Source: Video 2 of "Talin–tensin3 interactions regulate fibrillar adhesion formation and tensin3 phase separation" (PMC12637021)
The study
The authors examine how tensin3, an adaptor protein of integrin-based cell-matrix adhesions, interacts with talin, and what this interaction does to adhesions and to where tensin3 is found in cultured cells.

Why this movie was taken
When tensin3 was expressed exogenously, the authors often saw round tensin3-positive structures, particularly in the cytoplasm, and wanted to know what they are and how they behave in living cells. The movie shows an NIH3T3 mouse fibroblast transiently expressing GFP-tagged tensin3 (green, the only channel), plated on fibronectin-coated glass and imaged live at 37°C by spinning disk confocal microscopy. No drug treatment is stated. It is a single panel; the green box marks the area enlarged in a figure of the paper. One frame every 5 s, 5 min 15 s in total; the printed clock is min:s. Scale bar 10 µm.

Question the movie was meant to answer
How do the round tensin3-positive structures behave over a few minutes, in position, number, size and shape, and in relation to one another, especially inside the box?

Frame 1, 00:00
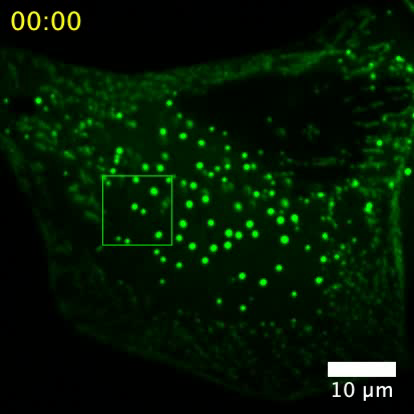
This NIH3T3 fibroblast grips fibronectin through integrins, whose cytoplasmic tails bind talin, the link to actin. Tensin3 joins these sites as an adaptor. From other work, it binds integrin tails, talin and actin-associated partners, and is enriched in mature and fibrillar adhesions, which slide centrally as actomyosin pulls on them. GFP-tensin3 therefore reports where the expressed protein gathers, though not the untagged endogenous pool.

At the start, tensin3 is split between two kinds of assembly. Toward the cell margins it occupies short, elongated streaks, many roughly parallel, as expected for adhesions aligned with tension. Through the central cytoplasm it is concentrated in dozens of separate, bright, round bodies, mostly about 1 µm or less across, over a dim diffuse pool; several lie within the boxed area. The round outlines and surrounding soluble protein would suit liquid-like condensates, in which surface tension favours spheres, and overexpression could promote their formation. However, tensin3-coated vesicles or solid aggregates could look similar at this resolution.

The live recording can help separate these options: droplets that touch should merge and relax into one larger sphere, whereas aggregates would stick together without rounding. A few bodies already sit side by side, but one frame cannot tell whether they will fuse.

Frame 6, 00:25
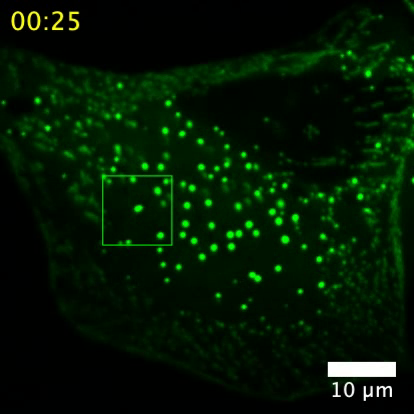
Two tensin3 bodies inside the box appear to be coalescing, the first support here for liquid-like behaviour. They start about 1.5 µm apart, draw together until they touch at around 00:15, and by 00:25 form a single, brighter, slightly elongated body. If they are droplets, surface tension is now pulling their joined contents toward a sphere. The remaining elongation means rounding is not finished, so two bodies stuck together below the resolution limit are still possible.

Below the central cluster, another pair closes from roughly 3 µm to contact, but both partners remain distinguishable. A third pair, in the cluster, nearly touches and then separates slightly, so proximity alone does not guarantee fusion; those two may lie at different heights.

Most bodies wander by only about a micron or less, probably through diffusion and cytoplasmic stirring by motors and actomyosin. The adhesion streaks barely move, consistent with their anchorage to fibronectin, whereas the round bodies are free to meet.

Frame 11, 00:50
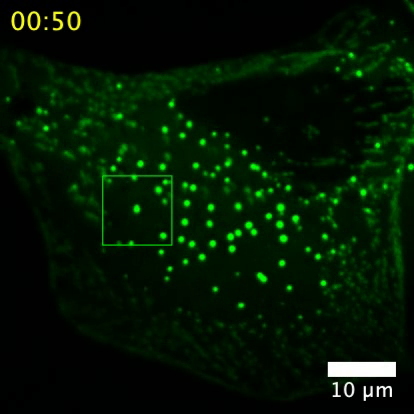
The tensin3 bodies continue to behave more like viscous droplets than rigid particles. In the box, the joined pair stays together as one body for the whole interval and is more compact by 00:50, with its remaining slight elongation pointing in a different direction. Surface tension rounding the joined contents would explain this, although rotation of an unevenly shaped body could contribute.

The pair below the central cluster shows that a first contact need not commit two bodies to fusion: they part slightly at 00:30–00:35, rejoin by 00:40, and still form an elongated body at 00:50. If this is coalescence, relaxation takes more than 10 s, suggesting a viscous interior or weak surface tension; tethering without mixing remains possible. Near the nucleus, another pair draws together from about 1 µm to apparent contact.

Other close neighbours stay distinct, so meeting at the same height, or draining the cytosol between them, may limit fusion. The adhesion streaks remain largely in place.

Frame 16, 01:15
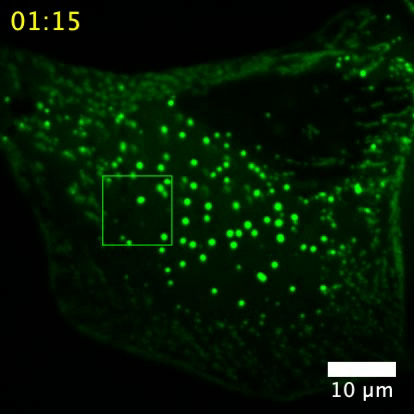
In the box, the joined tensin3 body reaches the step that best separates a liquid from a sticky aggregate: it relaxes toward a round shape. It is still about 1.3 times longer than wide until 01:05, then close to circular by 01:10–01:15, as it drifts roughly 1.5 µm. Surface tension would do this. However, the round outline fills only the last two frames, and an elongated body turned toward the viewer would look the same, so it has to persist. From contact at 00:15, rounding takes nearly a minute, slow for a micron-sized droplet and probably reflecting a viscous interior, low surface tension or both.

A second encounter begins in the box's upper corner, where a smaller body moves up to a larger neighbour and touches it by about 01:10; they remain distinguishable. The pair below the central cluster is shorter but still oblong, consistent with slower relaxation. Toward the opposite side of the cell, two bodies converge and by 01:10–01:15 form one oblong bright body, another probable coalescence.

Some bodies dim, perhaps by leaving the focal plane rather than dissolving.

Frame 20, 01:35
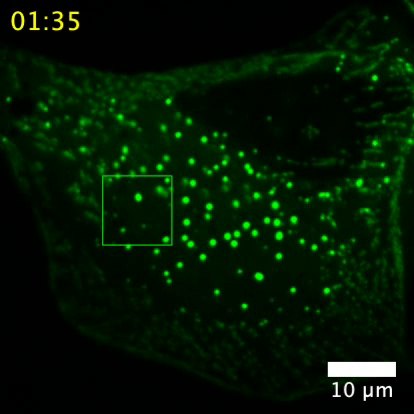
The tensin3 bodies keep relaxing toward spheres where they have joined. The merged pair below the central cluster shortens from about 1.5 to 1.2 times longer than wide. It has stayed joined since about 00:40, so its relaxation takes around a minute. The joined pair on the opposite side of the cell shortens in parallel. Such steady shortening favours viscous droplets over stuck aggregates, which would keep their shape. The boxed body stays single but is slightly oblong again, about 1.2 times longer than wide, so part of its round outline at 01:15 was probably orientation and its rounding is not quite complete.

The encounter in the box's upper corner is unresolved. The smaller body stays beside its larger neighbour, about 1 µm between centres, while both dim and blur, probably leaving the focal plane. Contact for some 25 s without mixing could mean a film of cytosol between them, or overlap at different heights.

Beside the nucleus, two of three bodies in a row close to contact by 01:30 and form an elongated doublet, while the third is left apart. Below the box, another pair approaches from about 2 to just over 1 µm without touching. Cytoplasmic movement thus keeps creating encounters, but few proceed quickly to merging.

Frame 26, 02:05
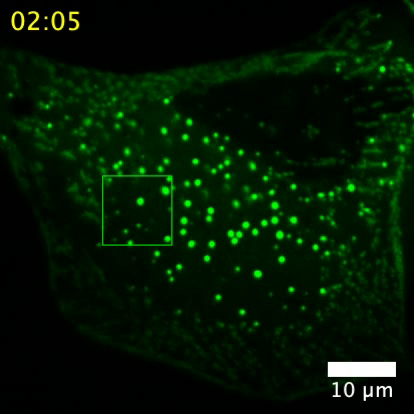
The tensin3 bodies achieve a second coalescence in the box, between the two bodies that met in its upper corner around 01:10. They linger side by side, briefly resolving to about 1.2 µm between centres at 01:40–01:45 while blurred, touch again by 01:55, and form one bright, slightly elongated body by 02:00–02:05. The smaller body can be followed next to its larger partner throughout, so this union comes about 50 s after first contact. Slow drainage of the cytosol between them, or a difference in height, could account for the delay. Both probably drifted back into the focal plane as they met, so the brightening cannot be credited to fusion alone, although the joined body is larger than the bigger partner was when in focus at 00:55. A third, dimmer body at the edge of the box stays separate.

The older mergers remain joined: the first boxed body is compact, the one below the central cluster is almost round, and the doublet beside the nucleus has shortened but is still oblong. This again suggests slow relaxation of viscous droplets.

Three bodies in the central cluster crowd into apparent contact by 01:55 yet stay distinguishable, while another close pair nearby moves apart. Contact therefore does not ensure rapid fusion.

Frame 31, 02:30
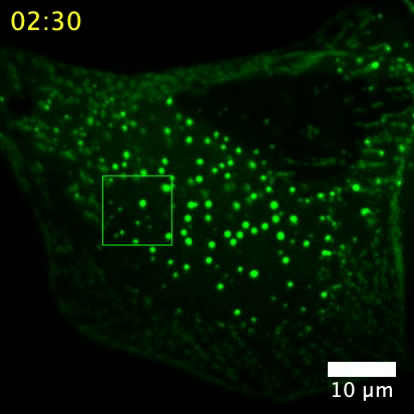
The tensin3 bodies now show that crowding can be reversed. The three in the central cluster spread from about 1.2 µm between centres to 1.4–1.8 µm, and a nearby, almost touching pair drifts apart to about 2 µm. Their close contact therefore neither mixed nor tethered them lastingly. Either they lay at different heights, or cytoplasmic movement parted them before the intervening layer of cytosol could drain.

New encounters arise elsewhere. Toward the adhesion-rich side opposite the box, two bodies about 2 µm apart close to about 1.3 µm by 02:10, linger side by side, and form an elongated body by 02:25–02:30. Just outside the box, a round body gains a small side lobe at 02:25–02:30 as a dim small body drifts up to it. Both could be early fusions, but neither has rounded yet.

In the box, the first merged body stays single and compact, while the upper-corner one remains joined but oblong, in keeping with slow relaxation of a viscous droplet. Several small dim bodies now show in the box where there were few a minute earlier, either newly formed or entering the focal plane.

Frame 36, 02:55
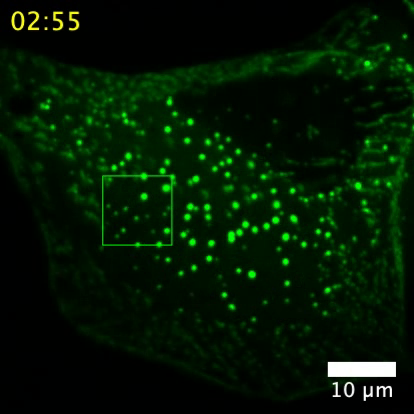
The tensin3 bodies now give a second chance to two members of the central trio that had crowded together and spread apart. From about 1.5 µm between centres, this pair closes to contact by 02:45 and forms one oblong body by 02:55, while the third stays separate. So an earlier separation does not make bodies unable to join; merging probably needs the right height and enough time in contact to expel the intervening cytosol. The new body has not rounded, so coalescence is likely but unproven.

The side lobe seen just outside the box separates into a distinct small body by 02:35–02:40 and keeps its identity, though it still brushes its larger neighbour at 02:55. The elongated candidate near the adhesions also comes apart: two bodies are distinct again by 02:35 and about 2 µm apart by 02:50. Both were contacts or overlaps, not fusions.

In the box, the first merged body drifts about 1 µm yet stays compact and single, as a relaxed droplet should. The upper-corner body also remains one, now looking slightly rounder. Its brightness fluctuates, perhaps with focal height.

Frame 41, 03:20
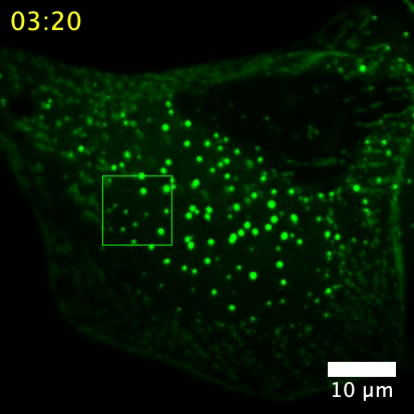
Inside the box, two small dim tensin3 bodies make the clearest new union of this interval. They lie just over 1 µm apart until 03:00, touch as an elongated form at 03:05, and are one round body, about twice as bright, by 03:10–03:15. Rounding within about 10 s is what a liquid predicts for small droplets, which relax faster than large ones, though near the resolution limit roundness is easily overstated. Near the box's lower corner, another dim body touches a larger one at 03:05–03:10 and is no longer distinguishable by 03:15, through absorption or loss of focus.

Beside the box, a smaller and a larger body lie side by side from 02:55, edge slightly apart by about 03:10, then close again and read as one oblong body at 03:20. Rounding still has to follow before merging is secure.

The two central-trio members stay joined throughout. Their body changes orientation but remains oblong 25 s after forming, in keeping with the near-minute relaxation of earlier mergers, though adhesion without mixing is not excluded. Other neighbouring pairs between the box and this cluster tighten to about 1.1 µm between centres, yet their partners remain distinct.

The upper-corner body fades around 03:05–03:10 and then recovers in place, which favours a change in focal height over dissolution.

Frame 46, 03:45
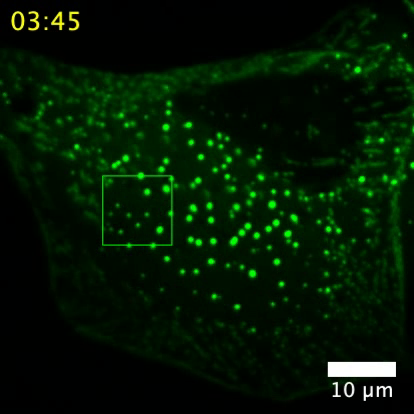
The tensin3 bodies mostly come apart this time. The unequal pair beside the box, which looked joined at 03:20, lengthens again into two lobes by about 03:30–03:35 and has about 1 µm between centres by 03:45, so that was only contact or overlap at different heights. Two of the tightened pairs between the box and central cluster also part, one from about 1 to 2 µm between centres, the other only slightly. Cytoplasmic movement evidently breaks up encounters as readily as it creates them.

The third neighbourhood yields a better candidate. The small body that appeared as a side lobe at 02:25–02:30, then parted, has hovered beside its larger neighbour and joins it by 03:35. The joined outline is about a fifth larger than the big partner alone, which favours addition of material over the small body simply leaving focus. It is still about 1.3 times longer than wide at 03:45, so relaxation has only begun.

The joined central-trio pair remains oblong 50 s after forming, so its relaxation is still unproven. In the box, both merged bodies stay single and compact, and most adhesion streaks hold position.

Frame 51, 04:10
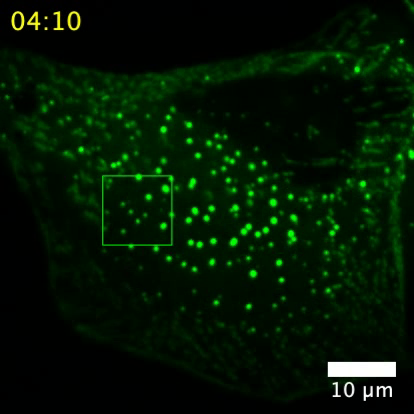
The tensin3 bodies give their slowest merger time to relax: the joined central-trio pair, plainly oblong until about 03:55, becomes more compact and is only slightly elongated by 04:10. That is about 75 s after joining, somewhat longer than the near-minute roundings seen before, and it weakens the idea of two solid bodies merely stuck together. A turn toward the viewer could still contribute to the rounder outline.

The unequal pair beside the box, apart since about 03:30, closes again from roughly 1 µm and forms one elongated body by 04:10. Its earlier failed contact means that this union must persist and round before it counts as fusion. Across the central cluster, a small body meets a larger one by 04:05 but remains a distinct lobe. Another pair narrows from about 2 to 1.2 µm, then widens slightly without touching, consistent with random cytoplasmic movement rather than attraction.

In the box, the merged bodies remain single and compact.

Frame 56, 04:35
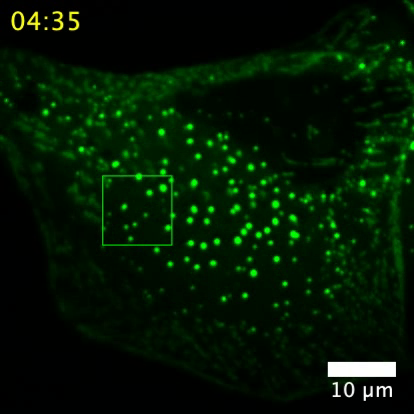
Two small tensin3 bodies inside the box give another clean, brief coalescence. They start about 1.6 µm apart, close to about 1 µm by 04:15 and become one brighter oval body by 04:25, which shortens from about 1.4 to 1.2 times longer than wide by 04:35. Relaxation over 10–15 s, against about a minute for the larger mergers, is what a liquid predicts: at similar viscosity and surface tension, smaller droplets relax faster. Small size near the resolution limit may exaggerate the roundness, however.

The unequal pair beside the box has stayed joined since 04:10 but remains oblong to 04:30 and looks shorter only in the last frame, so mixing is not yet shown. The central-trio merger becomes nearly round by 04:30–04:35, about 95 s after joining, which favours a slowly relaxing liquid.

Across the central cluster, the small lobe blends further into its larger partner, the joined outline shortening from nearly twice to about 1.4 times longer than wide, while a second, dimmer small body stays separate beside them. Closer to the nucleus, two bodies about 1 µm apart join into an oblong one by 04:25, still unrelaxed. Another touching pair in the cluster loosens into two distinguishable lobes, so contact still does not guarantee mixing.

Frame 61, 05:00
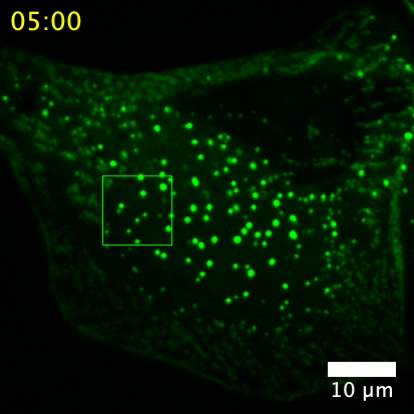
The tensin3 bodies now sort their candidate fusions into those that hold and those that reopen. The unequal pair beside the box never fully parts but lengthens to two lobes by 04:55; its shorter outline at 04:35 was probably two touching bodies turned toward the viewer. The oblong joining closer to the nucleus also resolves into two lobes by 05:00. A fully mixed liquid droplet would not be expected to reopen unaided, so these were probably tethered or overlapping bodies.

The union across the central cluster holds instead. Its lobe has disappeared into the larger partner and the joined body shortens from about 1.4 to 1.2 times longer than wide, roughly 55 s after contact, while the separate dim body beside it moves about. The central-trio merger stays round.

Encounters continue. At the cluster edge nearest the box, two bodies close from about 1.9 to 1.1 µm and touch by 04:50, yet stay distinct 10 s later. Just below the box, another pair closes from about 3 to 1 µm, mostly without contact yet. Inside the box, a small dim body drifts up to the recently merged one, while two small neighbours move apart.

The larger boxed mergers remain compact, so they still support slow, viscous coalescence.

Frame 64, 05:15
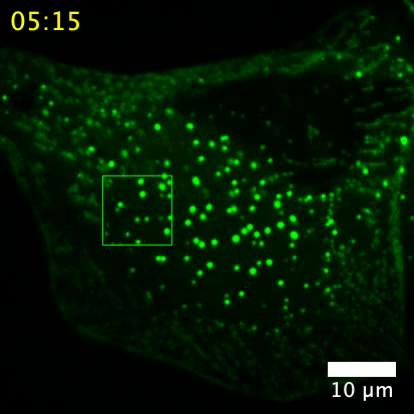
The tensin3 bodies end the movie still meeting and parting. The pair just below the box tightens from about 1 to 0.7 µm between centres yet keeps two lobes. Near the nucleus, small bodies in a row crowd into an oblong cluster, and nearer the adhesion-rich side a small body closes onto a larger one. None has time to round, so these are contacts, not proven fusions. In the central cluster, a small body beside a larger one moves away within 15 s and approaches another neighbour, so it was neither absorbed nor firmly tethered.

Adhesion streaks largely hold position while the bodies roam. Across the five minutes, mobility, round shape and a few slow roundings favour viscous, liquid-like condensates of tensin3 over rigid aggregates. Many contacts reversed, however, so fusion is occasional, and focal height may disguise some outcomes. GFP-tensin3 alone cannot reveal a surrounding membrane or internal exchange; photobleaching recovery and membrane markers would test those.

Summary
Tensin3 joins integrin adhesions, where talin links integrin tails to actin. In this fibroblast, GFP-tensin3 occupies anchored adhesion streaks, a dim diffuse pool and many round cytoplasmic bodies. The streaks largely hold position for five minutes, while the bodies wander, meet and part.

Several encounters end in lasting union. In the box, two bodies touch by about 00:15, are nearly round at 01:15 and settle there after about 01:40. Two more meet in its upper corner around 01:10 and unite by 02:00. A pair below the central cluster joins around 00:40 and is close to round by 01:55. Two central-cluster bodies join by 02:55 and are round by 04:35. Others join across the central cluster at 04:05 and on the opposite side of the cell at 01:10, each shortening over about a minute. Two small pairs in the box unite near 03:05 and 04:25 and round within about 10–15 s. These relaxations, slower in larger bodies, suggest viscous droplets rounded by surface tension. Other contacts reverse: a pair near the adhesions parts by 02:35, and the unequal pair beside the box stretches back to two lobes by 04:55. One small body touches a neighbour at 02:30, parts, and joins it only at 03:35.

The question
The movie answers most of it. Position: central bodies move randomly, typically about 0.5 µm in 25 s and 1 µm in 140 s. Shape: mostly round, oblong after joining, then rounder. Relation: repeated contact, with some fusions, clearest for the first boxed pair, the pair below the central cluster and the central-trio pair. No single body clearly splits. Number: fusions do not lower the count, which in the central region rises from about 40 to 50 bright bodies, though movement through focus makes this uncertain. Fusion and rounding favour liquid-like condensates over rigid aggregates but cannot alone exclude membrane-bound compartments. Elsewhere, condensates of the related tensin1 fuse, split, recruit tensin3 and lack a membrane by electron microscopy (PMC13396368).

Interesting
First, similar-looking contacts merge at once, merge after some 50 s, or reverse. A surface layer or slow drainage of cytosol might resist fusion, though height differences could explain many cases. Confidence is moderate; fast volumetric imaging with membrane markers would test it.

Second, small dim bodies inside the box increase from about one at 01:15 to seven or eight near 03:00, and more bright ones are present by 05:00. New condensates might be nucleating and growing, or existing ones entering focus. Confidence in nucleation is low; tracking whole-cell volume and total number at different expression levels would separate these.

Third, many central bodies stay in loose rows from 02:55 to 05:15, yet neighbours hardly move together. Slow, nearly diffusive motion may be enough to preserve the pattern; caging by filaments or organelles would slow it further. Confidence is low to moderate; tracking bodies after acute depolymerisation of actin or microtubules would test it.

